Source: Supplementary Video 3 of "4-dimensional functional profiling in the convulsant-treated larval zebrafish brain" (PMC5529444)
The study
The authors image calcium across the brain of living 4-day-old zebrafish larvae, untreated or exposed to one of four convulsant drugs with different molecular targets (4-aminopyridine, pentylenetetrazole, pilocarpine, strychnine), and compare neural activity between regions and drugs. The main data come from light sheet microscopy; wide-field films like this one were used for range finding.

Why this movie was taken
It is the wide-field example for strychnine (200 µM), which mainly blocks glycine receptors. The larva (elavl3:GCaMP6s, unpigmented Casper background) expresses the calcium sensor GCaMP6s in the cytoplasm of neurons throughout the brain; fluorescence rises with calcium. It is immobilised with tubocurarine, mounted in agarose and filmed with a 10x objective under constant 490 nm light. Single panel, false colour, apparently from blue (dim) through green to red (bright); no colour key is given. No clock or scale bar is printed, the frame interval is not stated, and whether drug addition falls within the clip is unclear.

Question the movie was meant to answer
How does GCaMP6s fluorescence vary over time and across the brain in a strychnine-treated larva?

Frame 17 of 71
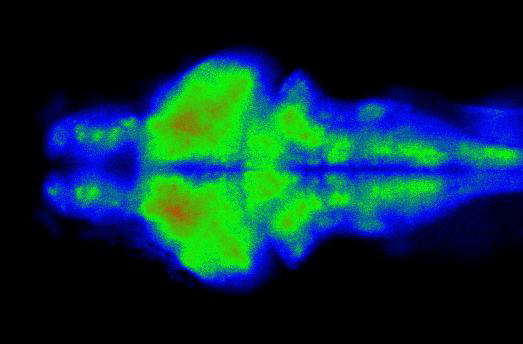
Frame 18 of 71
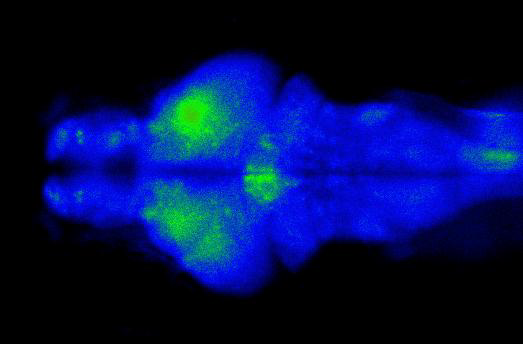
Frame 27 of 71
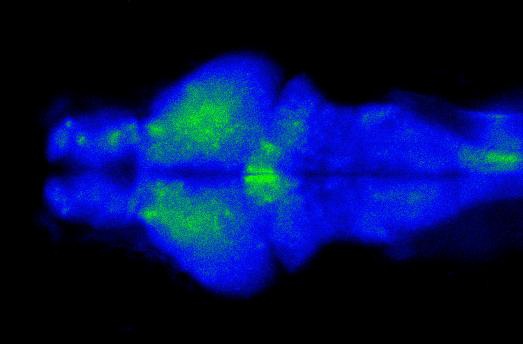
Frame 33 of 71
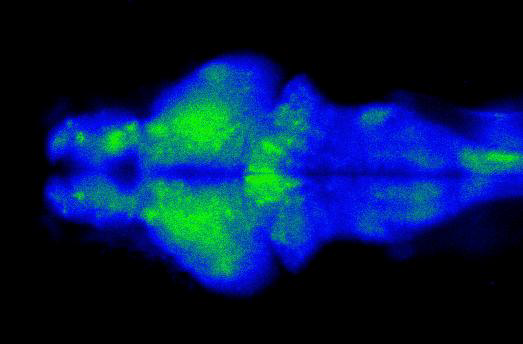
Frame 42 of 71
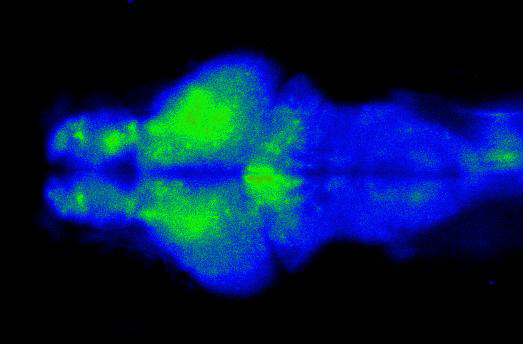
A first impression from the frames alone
Hindbrain events coincide with left-right matched tectal activity, while strong lopsided tectal discharges leave the hindbrain quiet. At the hindbrain events (17, 39, 46, 57) the frames show the two tectal lobes nearly mirror-matched. At 46 and 57 a rear outer focus seen in one lobe shortly before (45, 55) has gone and activity is centred in both lobes. The strong tectal discharges at 52, 61 and 70 keep an obvious one-sided rear focus, and the rear hindbrain hardly responds. Symmetry, not strength, may therefore mark the hindbrain state. Inference: a common input or a midline brainstem source may reset both lobes and recruit the hindbrain together, whereas bursts generated inside the tectum stay local. Matched lobes also occur without a hindbrain event (29, 31, 65), so symmetry is not sufficient, and four events are few.

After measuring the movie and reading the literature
Paired hindbrain events need no matching midbrain burst
In one strychnine-treated fish larva, three of three brief hindbrain events after frame 17 share a two-sided cerebellum-and-hindbrain pattern, one of them with no response in the visual midbrain, so left-right balance of the midbrain does not by itself mark these events.

First, what went against claims. A whole-lobe asymmetry index is no lower at the four hindbrain events than in random frames (p=0.29), which meets the first reader's own refutation test, and no symmetry index tracks the hindbrain across the film. My own earlier reading, that hindbrain events and tectal bursts are independent, also failed: the two regions covary, even after the six hindbrain frames are removed (rho 0.34, p=0.01). I withdraw it.

What is seen is this. The hindbrain rises briefly at 17, 39, 46 and 57, and weakly at 33 and 62. In 3 of 3 named events after 17, two cerebellar and two hindbrain spots light up together. Spots chosen from two events predict the third, ahead of every frame except 17. The spots are not exclusive: cerebellar ones also rise at 33, 52 and 70, and 62 lacks them. The tectum takes part to a varying degree, and not at all at 39.

Separately, strong one-sided rear foci occur in the tectum, 9 of 13 in the lower lobe. At the three named frames, 52, 61 and 70, the hindbrain stays near baseline, as reported. No named hindbrain event has such a focus, but chance gives that 35-42% of the time. Foci rarely persist: 2 of 13. Their disappearance is no sign of a reset.

One measure supports the reader. The transient maps of the two lobes are more alike at hindbrain events than in amplitude-matched frames, here and under PTZ; 4AP is borderline and the untreated fish is not significant. Shared bilateral recruitment is therefore plausible. Its source is untested, scattered deep light is not excluded, and one PTZ event is strongly lopsided.

Supplementary Fig. 4A probably plots this recording, at about 59 s per frame. Four events fit its spikes and no circular shift fits as well, but the late ones alone fit only at p=0.025, and 33 has no counterpart. If right, frame 17 is probably a response to adding solution, and consecutive frames cannot show one event causing another.

The source paper plots the regions with lobes pooled; none of Figs 3-7 or Supp. Fig. 4 splits left and right. PMC6424556 already describes cerebellum-hindbrain transients without tectum under 4-AP. What remains new is small: that pattern in one strychnine larva, 3 of 3 events. The result is ordinary.

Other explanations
1) A midline or common source resets both lobes while recruiting the hindbrain: 0.1. For: lobe-map correlation. Against: no tectal transient at 39; foci vanish anyway (11 of 13); sampling probably a minute apart. Needs fast imaging; cannot be run.
2) Shared bilateral recruitment without reset: 0.4, compatible with the best explanation. For: amplitude-matched test here and in PTZ. Against: 39 tectum, PTZ frame 64, unremarkable 33 and 62, 4AP borderline.
3) Map correlation is signal-to-noise or scattered wide-field light from deeper bilateral tissue: 0.2. For: it rises with amplitude (rho 0.39; PTZ 0.57). Against: amplitude matching leaves it. Depth cannot be tested.
4) Flicker or splicing as the cause of the events: below 0.03. At 39 the forebrain falls while anatomically paired hindbrain spots rise. Small global brightness changes could still contribute to the hindbrain-tectum covariation.
5) Absence of rear foci at events is chance: 0.35-0.42 by base rate, not excluded.

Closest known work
Nearest: PMC6424556 (opened by passages). PTZ events involve all regions and spread front to back at 20-30 fps; 4-AP transients are confined to cerebellum and hindbrain. Same: hindbrain-cerebellar events can occur without tectum, as at frame 39. Differs: drug, speed, no left-right tectal index in the passages read. New here: the same pattern in one strychnine fish, 3 of 3 held-out events.
PMC6707163 (opened by passages): PTZ; synchrony rises locally before seizures, then all regions synchronise. Same: local versus brain-wide regimes. Differs: PTZ, single cells, no symmetry index in passages.
PMC9139036 (opened by passages): midbrain-hindbrain correlation rises before PTZ seizures; consistent with the covariation found here. No tectal symmetry in passages.
PMC7035958 (review, opened by passages): nothing relevant found.
PMC7438329 (abstract only): strychnine causes bilateral contractions on touch in zebrafish embryos; no imaging mentioned.
PMC6884480 (abstract only): commissural intertectal neurons, a possible route for matching lobes.

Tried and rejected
Withdrawn after test: that the two event types are independent (hindbrain-tectum covariation rho 0.48; 0.34 without event frames, p=0.01). Rejected: whole-lobe asymmetry and all-frame correlations as evidence for the finding; reset; flicker as the main cause. Rear-focus contrast does not repeat in other movies; adding 33 and 62 gives p=0.23 for rear asymmetry against random frames, though p<0.001 against amplitude-matched ones; map correlation survives at p=0.004-0.034. PTZ and 4AP movies match their Supp. Fig. 4A traces only roughly, so no match is claimed. Eleven indices on four events: p-values near 0.05 carry little weight. Not runnable: lead-lag, depth of the signal, more strychnine fish.

